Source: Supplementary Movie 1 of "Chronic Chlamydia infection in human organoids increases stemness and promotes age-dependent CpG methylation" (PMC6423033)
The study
The authors infect organoids grown from human fallopian tube epithelial cells with genital strains of Chlamydia trachomatis, an obligate intracellular bacterium that grows in inclusions inside host cells, and follow the infection and the epithelium over short and long periods.

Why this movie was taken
To follow the acute infection in a living organoid in real time. The organoid is an epithelial monolayer around a lumen. Green is a membrane-targeted GFP (pCT-Mem-GFP) in the epithelial cells; red is mCherry made by the bacteria (the methods describe an mCherry strain of serovar K). Single panel: a 3D reconstruction (Volocity) of confocal stacks of about 30 planes, taken every 10 min. Imaging is stated as 24 to 72 h after infection (about 50 h in the methods). No clock or scale bar is visible in the frames seen; a grid is drawn but its spacing is not stated. The exact time per movie frame is unsure.

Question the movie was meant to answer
What happens over time to the bacteria and to the epithelium of an infected organoid, and where are the bacteria?

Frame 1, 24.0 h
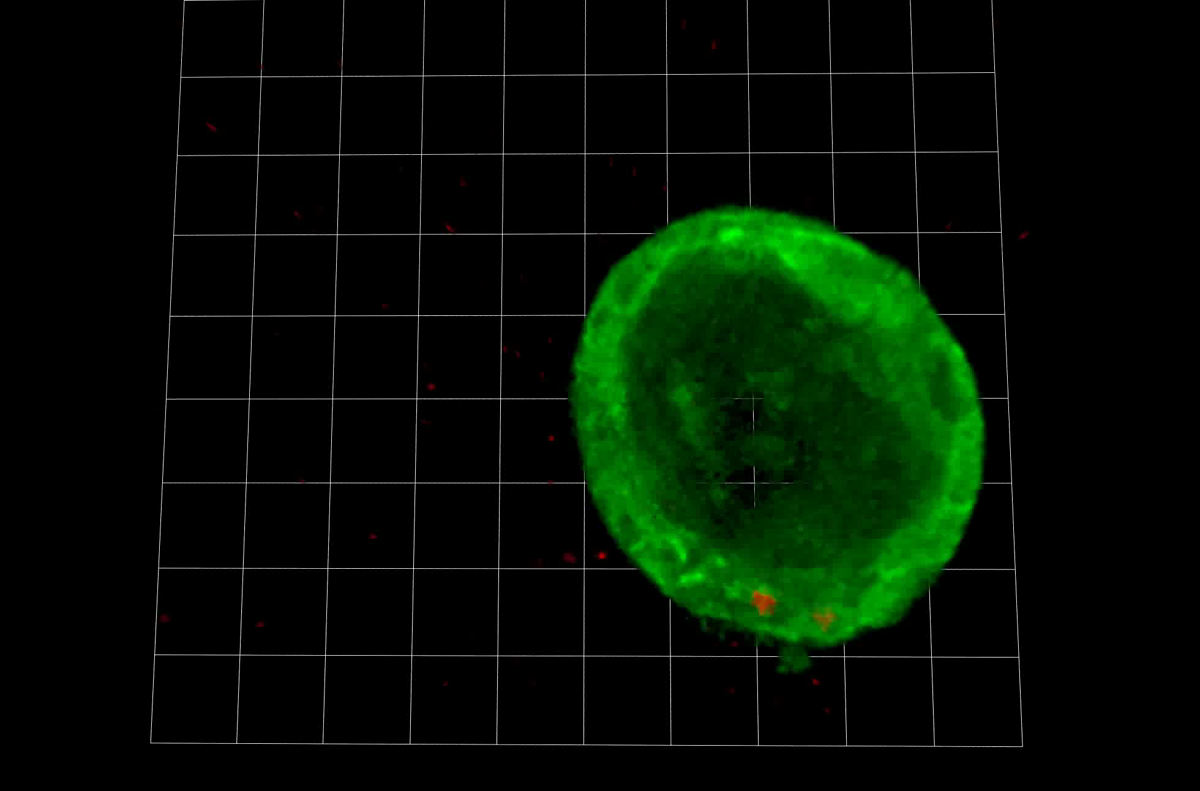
This organoid is a closed sheet of human fallopian tube epithelium, one cell thick, wrapped around a fluid-filled lumen. In organoids of this type the apical, secretory and ciliated surfaces normally face the lumen and the basal surfaces face the surrounding matrix. Junctions between the cells seal the two sides from each other. *Chlamydia* enters as a small infectious elementary body, converts to a dividing reticulate body inside a membrane-bound inclusion, then converts back and leaves by host-cell lysis or by extrusion of the inclusion, typically after two to three days. The movie can therefore test whether inclusions grow, which side the bacteria exit from, and whether the epithelium holds together.

At about 24 h the epithelium is intact: membrane GFP outlines a continuous, smooth wall around a dim lumen. Infection is sparse. Two compact mCherry clusters sit within one stretch of the wall, probably growing inclusions in one or a few cells, though the projection cannot prove their depth. Fainter mCherry specks lie scattered outside the organoid, probably leftover inoculum or bacterial debris in the matrix. A small GFP-bearing fragment clings to the basal surface near the clusters; it may be shed membrane or a dying cell, and one frame cannot link it to infection.

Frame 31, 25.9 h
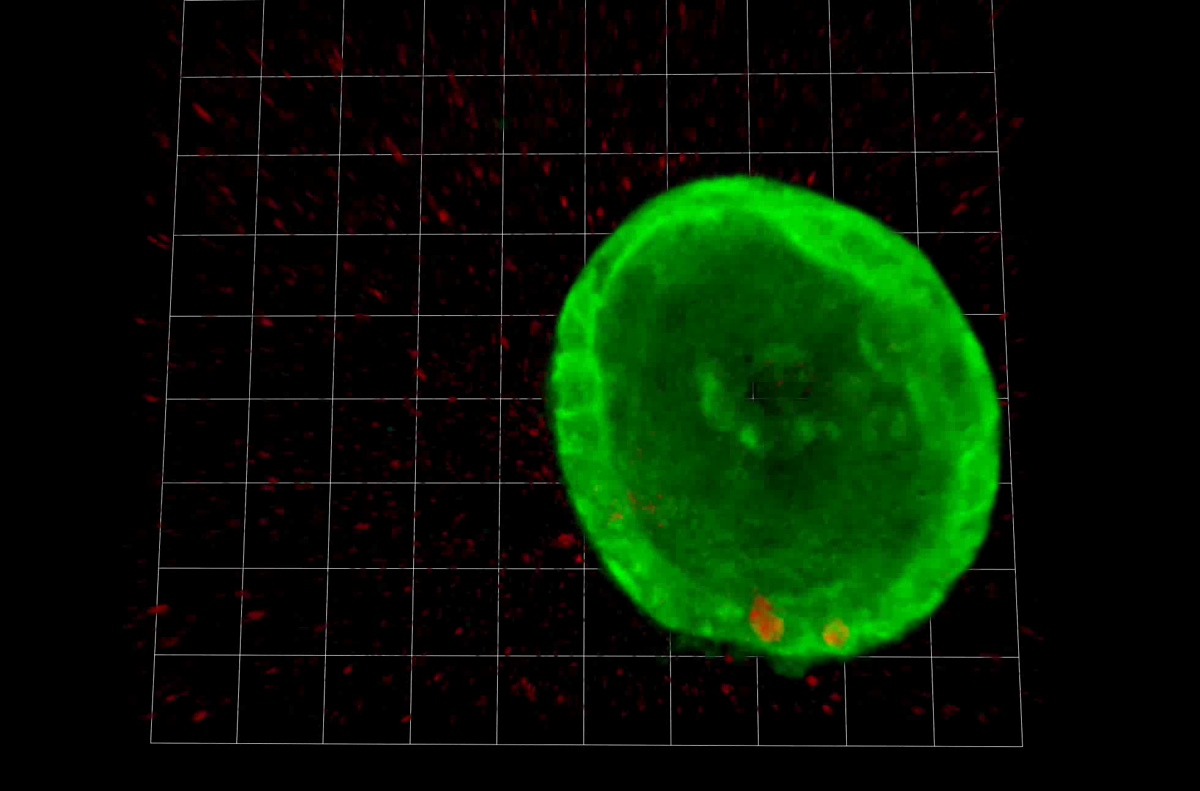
The epithelium stays sealed while the organoid slowly swells: over about two hours the outline widens steadily by roughly a tenth, with no gap in the membrane-GFP wall. Epithelial ion transport drawing water into the lumen is a plausible cause, since cysts like this inflate that way in other systems, but cell spreading or growth could contribute and nothing here ties the swelling to infection.

Bacteria remain within or against the wall. The two original mCherry clusters persist at the same sites, as expected if reticulate bodies are dividing inside retained inclusions. A third, fainter group of specks appears in a neighbouring stretch of wall by about 24.6 h and persists, probably another inclusion becoming detectable.

Both signals rise together over the last twenty minutes or so, from about 25.6 h, suggesting a gain or display change, so inclusion growth cannot be measured across it. The external specks that appear with it are mostly background rather than evidence of release, but the brightest one beside the wall sits where a speck already lay at 24 h, so it may be held in the matrix.

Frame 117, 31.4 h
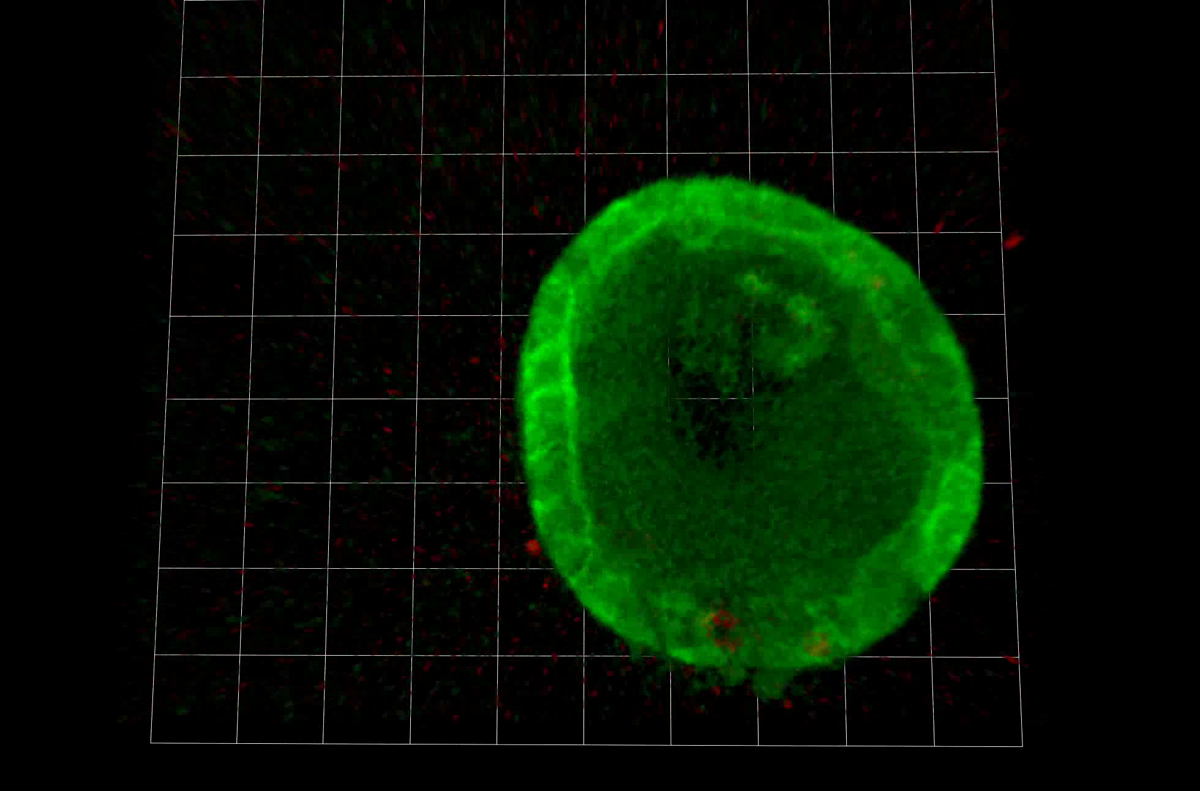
The organoid is still a sealed epithelium, and its swelling has nearly levelled off: it widens slightly until about 28.7 h, then holds or shrinks a little. Lateral membranes separate tall cells in one flank, facing a continuous luminal border, so polarity and junctions look preserved there. The dark central patch is probably incomplete stack coverage rather than a rupture.

The two main bacterial clusters stay at the same wall sites, but the larger one changes from compact to mottled, almost ring-like, and both dim. *Chlamydia* may be redistributing toward the inclusion margin, but background mCherry fades too, so bacterial loss cannot be inferred. The third group also fades, while faint specks appear in the opposite wall from about 26.8 h and recur, possibly another infected cell. No bacterial release is visible.

GFP-bearing clumps over the lumen rearrange, abruptly between 29.6 and 30.5 h. They could be shed cells or membrane drifting in luminal fluid, or wall cells brought into view as the organoid turns; nothing ties them to infected cells.

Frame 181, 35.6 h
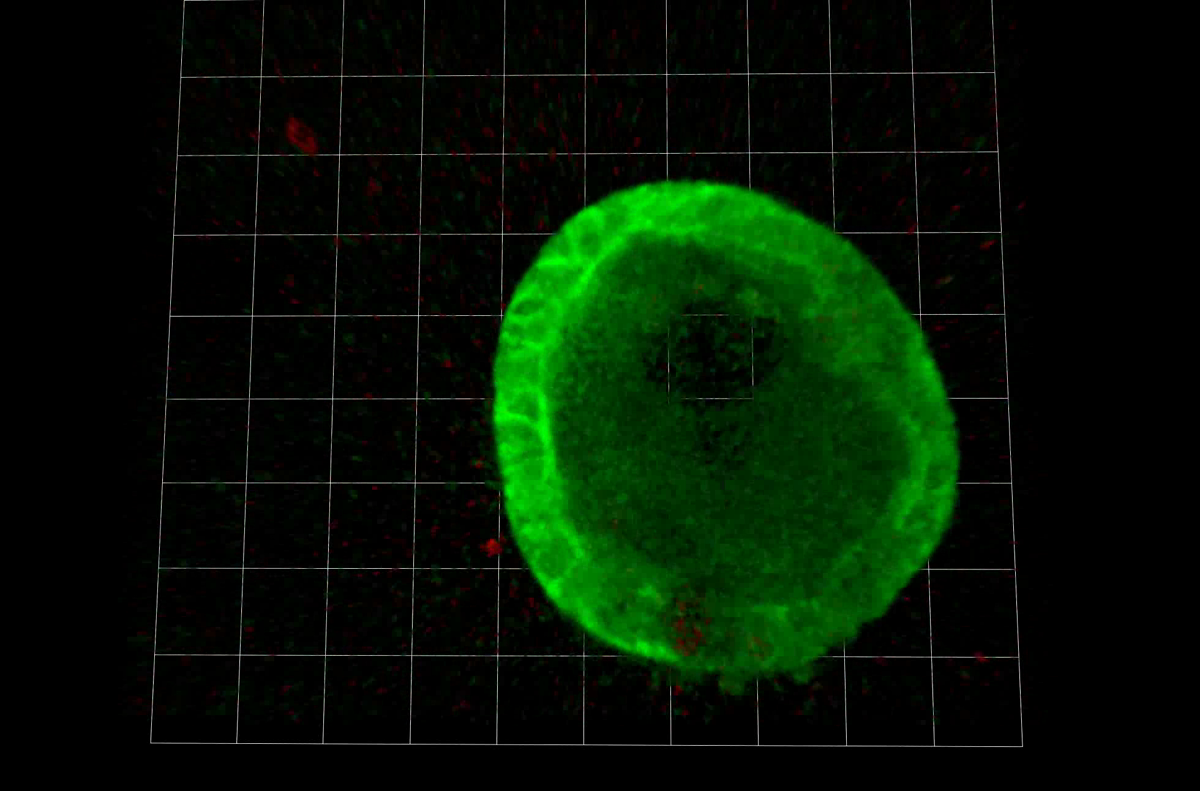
The epithelium holds its barrier and has stopped swelling: the organoid's width is essentially unchanged over four hours, so fluid entry and loss are probably near balance. Membrane GFP now resolves lateral walls between tall cells along more of one flank, ending on a continuous luminal border. That border kinks inward around 32-33.5 h, then smooths, suggesting that cells reshape without losing contact.

The larger bacterial cluster persists in its stretch of wall, still mottled. The smaller fades after about 32-33 h but does not vanish, and specks in the opposite wall fade too; inclusions moving out of focus, bleaching or bacterial loss could each explain this. Beneath the clusters, the basal GFP fringe becomes broader and more ragged, possibly shed membrane or dying cells. A faint mCherry body appears in the matrix just off the basal surface around 32.5-33 h and then fades, and a more distant one appears at 35.6 h. Neither has a track back to a cluster, so release is not shown. A few other external specks persist and drift with the organoid, so these are probably matrix-held material.

The luminal clumps fade by about 35 h, having moved or dispersed.

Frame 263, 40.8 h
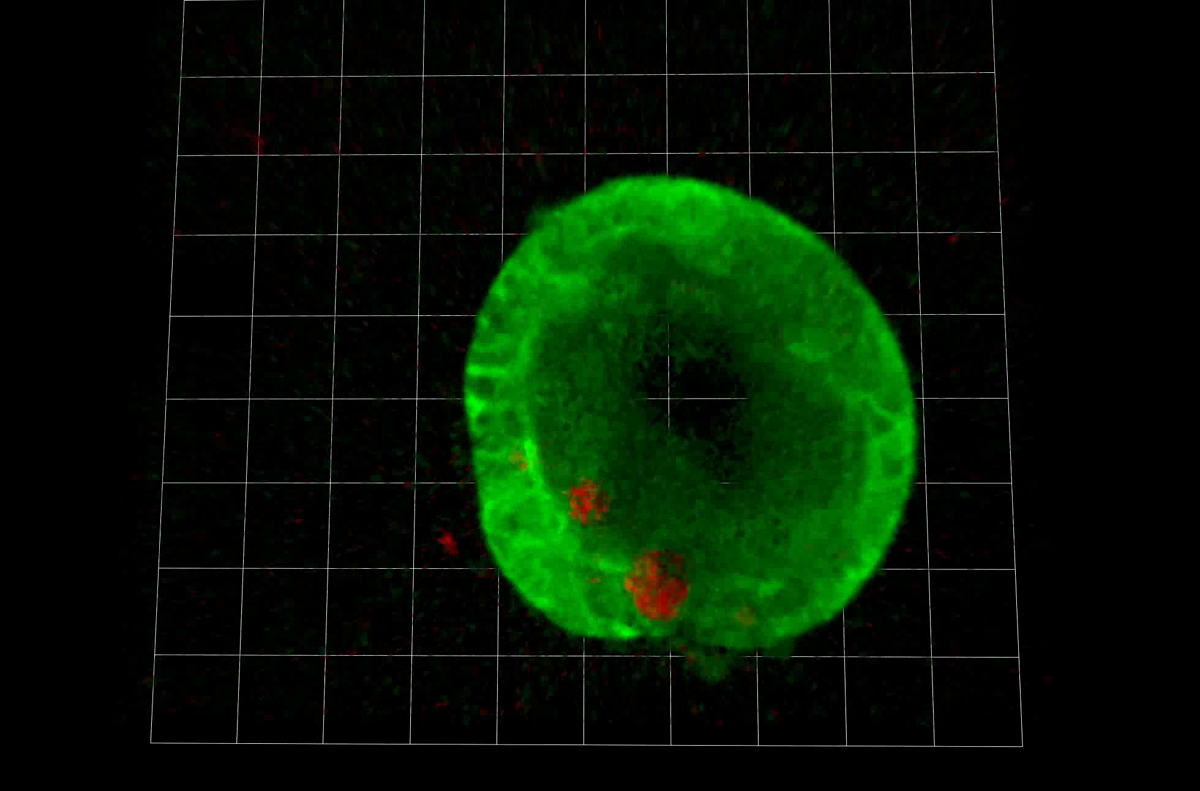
The infected cells now look like hosts to expanding inclusions. The larger bacterial cluster turns from scattered specks into a densely filled, rounded body, mainly between 37.3 and 39.9 h. A GFP-poor round zone already surrounded the specks at 36.4 h, so bacteria may be packing an existing vacuole as well as enlarging it. A second cluster emerges near the luminal edge from 36.4 h and brightens in parallel, while the original smaller cluster persists faintly. Background and matrix-held mCherry do not rise with them, which argues against a gain change and for bacterial multiplication, although turning of the organoid could add to it.

The large inclusion now sits farther from the basal surface and toward the lumen, consistent with apical bulging, but the projection cannot prove this. No release is visible and the wall stays continuous; the organoid shrinks only slightly. The distant mCherry body outside fades by about 37.3 h without approaching the organoid.

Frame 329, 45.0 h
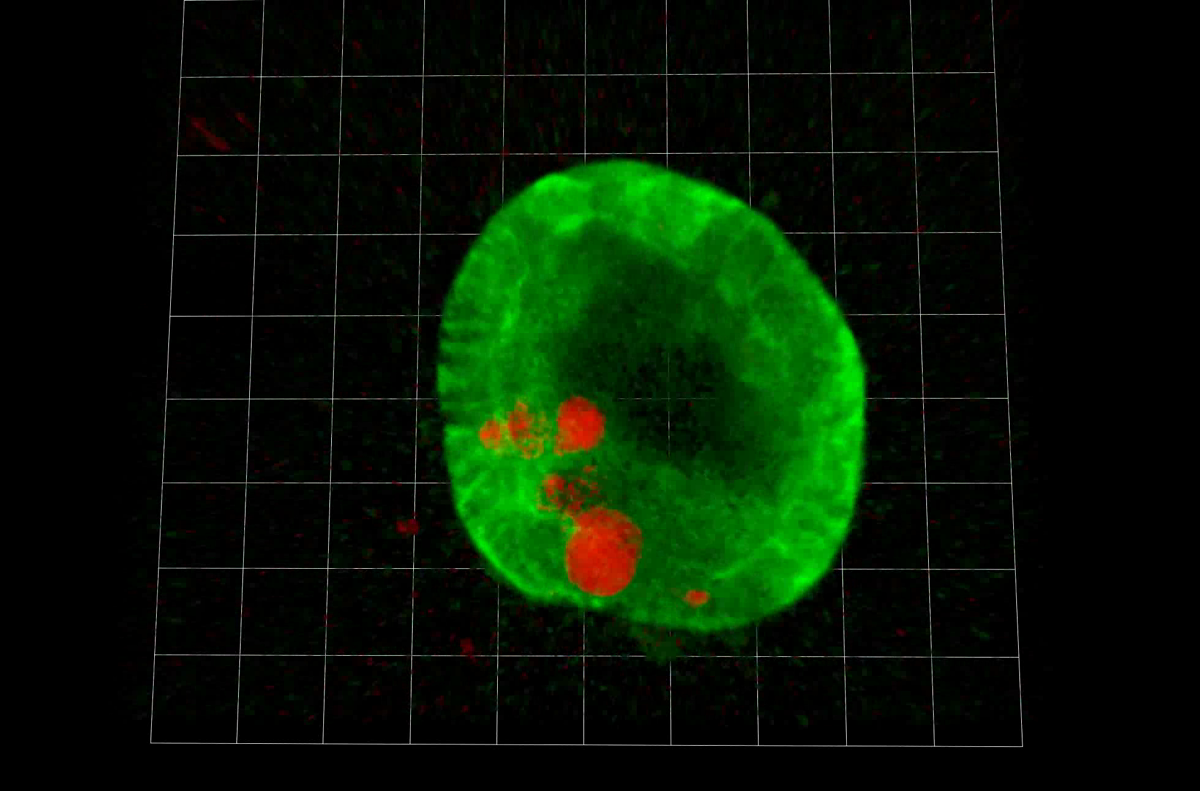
The bacteria now appear to be multiplying in several infected sites at once, out of step with each other, and one infected body makes a sudden lumenward move. Between two consecutive images, at about 41.4 h, the second inclusion shifts toward the lumen by most of its own width while its mCherry becomes dimmer and looser; it then settles part of the way back, rounds up and brightens. The wall and the largest inclusion do not move with it, so a change in the infected cell, such as bulging or partial expulsion, is likelier than tilt. Its later growth suggests the bacteria still had a supportive host.

The largest inclusion fills in its remaining mCherry-poor notch and becomes a solid sphere about 30% wider, mostly after 42.9 h. Grainy clusters strengthen between the two from about 42.4 h and in the flank wall mainly after 43.6 h, and the small basal cluster becomes compact. Matrix-held mCherry does not brighten comparably, so multiplication is the likeliest cause. The grainy clusters are probably slower inclusions from the original inoculum: no release is seen that could seed new ones, and the flank site was already faintly visible.

The wall stays continuous while the organoid narrows by about 5%. The largest inclusion keeps a similar small gap from the basal outline while its centre moves lumenward, so it is expanding mainly in the apical direction.

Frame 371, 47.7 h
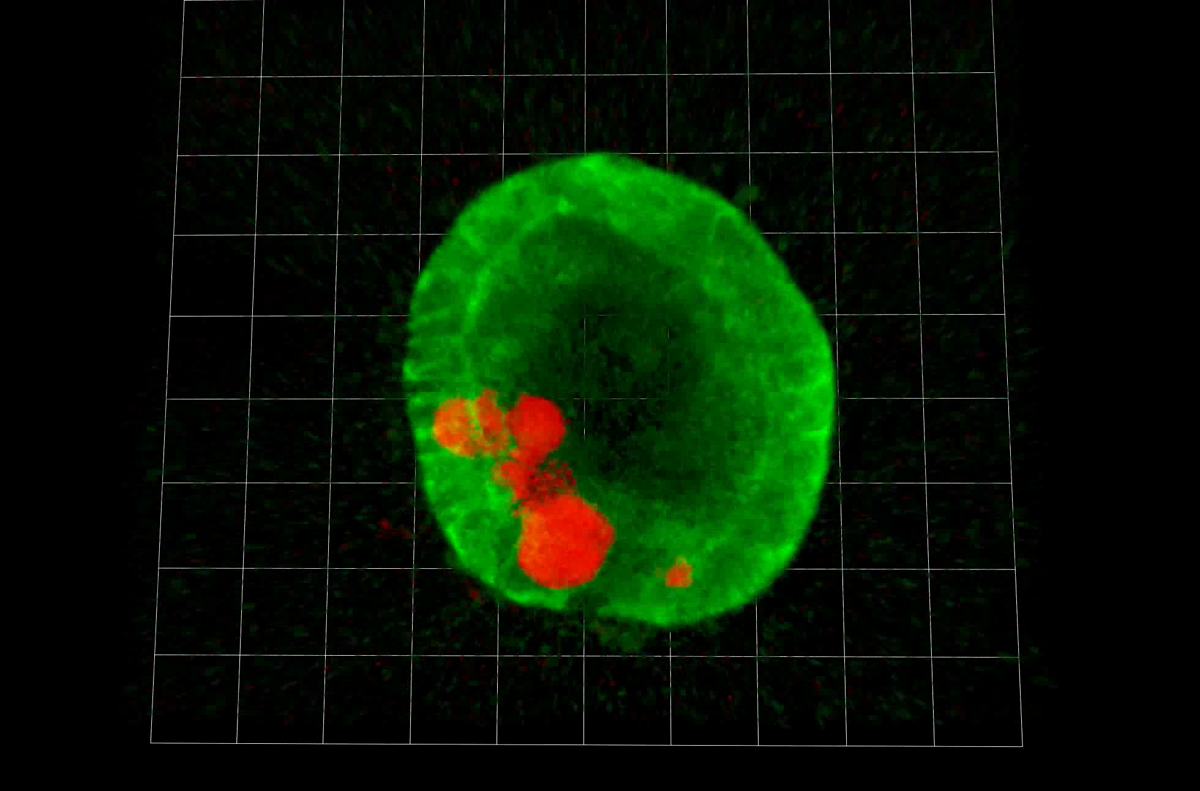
The bacteria keep multiplying while the epithelium holds its size, so the infection is expanding inside host cells rather than spreading out of them. The largest inclusion widens by about a quarter, fairly steadily. The second widens by about a fifth, nearly all of it in one step at about 47.5 h, when it also shifts along the wall toward the mottled cluster by almost half its width; a change of shape or position is therefore likelier than growth at that moment. The flank cluster fills in by 45.9 h, and the small basal one enlarges too. Matrix-held mCherry fades meanwhile, which argues against a gain change.

Several inclusions now nearly touch. Inclusions sharing a cell can fuse through the bacterial protein IncA (PMC6588587), but the mottled cluster between the two large ones stays distinct and no fusion is shown. A membrane-GFP line divides the flank cluster from about 45.5 h and runs on into the luminal border, so it is probably apical membrane with mCherry projecting on both sides of it, rather than a wall between two infected neighbours.

The earlier narrowing ends near 46.5 h and the organoid begins to widen again, so the lumen is probably still sealed. The basal rim beside the largest inclusion stays faint, perhaps thinned, but no mCherry visibly crosses it or spills into the lumen.

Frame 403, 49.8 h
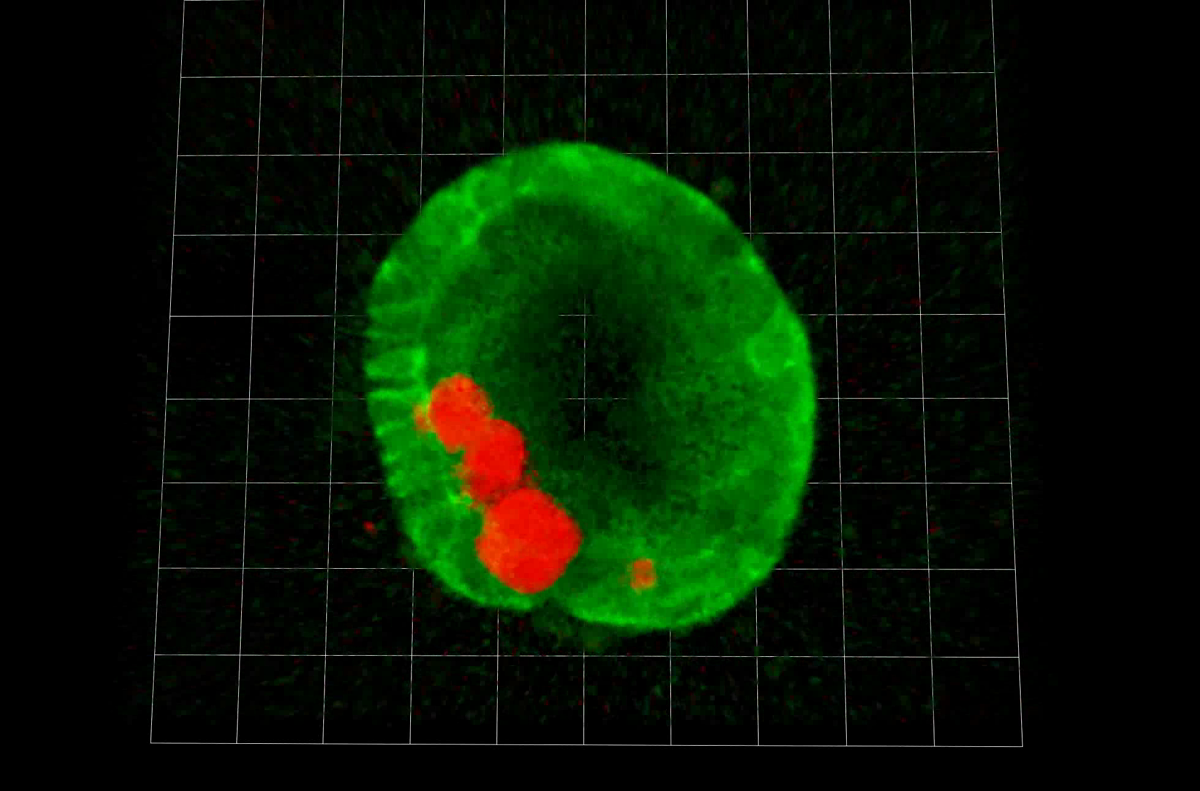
Infected material appears to be shifting toward the lumen, possibly the first step of expelling it. In the flank cluster, the basal lobe shrinks while the lobe across the membrane-GFP line enlarges, mainly after 48.8 h; by 49.8 h nearly all the mCherry forms one rounded body on the luminal side, over tall, GFP-outlined cells. Because that line continues into the luminal border, the material seems to be moving past the apical surface. A coordinated loss on one side and gain on the other suggests movement more than multiplication. Apical extrusion of the host cell or its inclusion is plausible, since epithelia commonly shed damaged cells this way, but organoid rotation changing the overlap could look similar, and no body floats free.

The mottled cluster compacts against the second inclusion, which moves toward the largest; fusion cannot be distinguished from overlap. The largest inclusion widens by under a tenth, slower than before. The wall stays continuous and the organoid widens slightly, so the barrier probably holds.

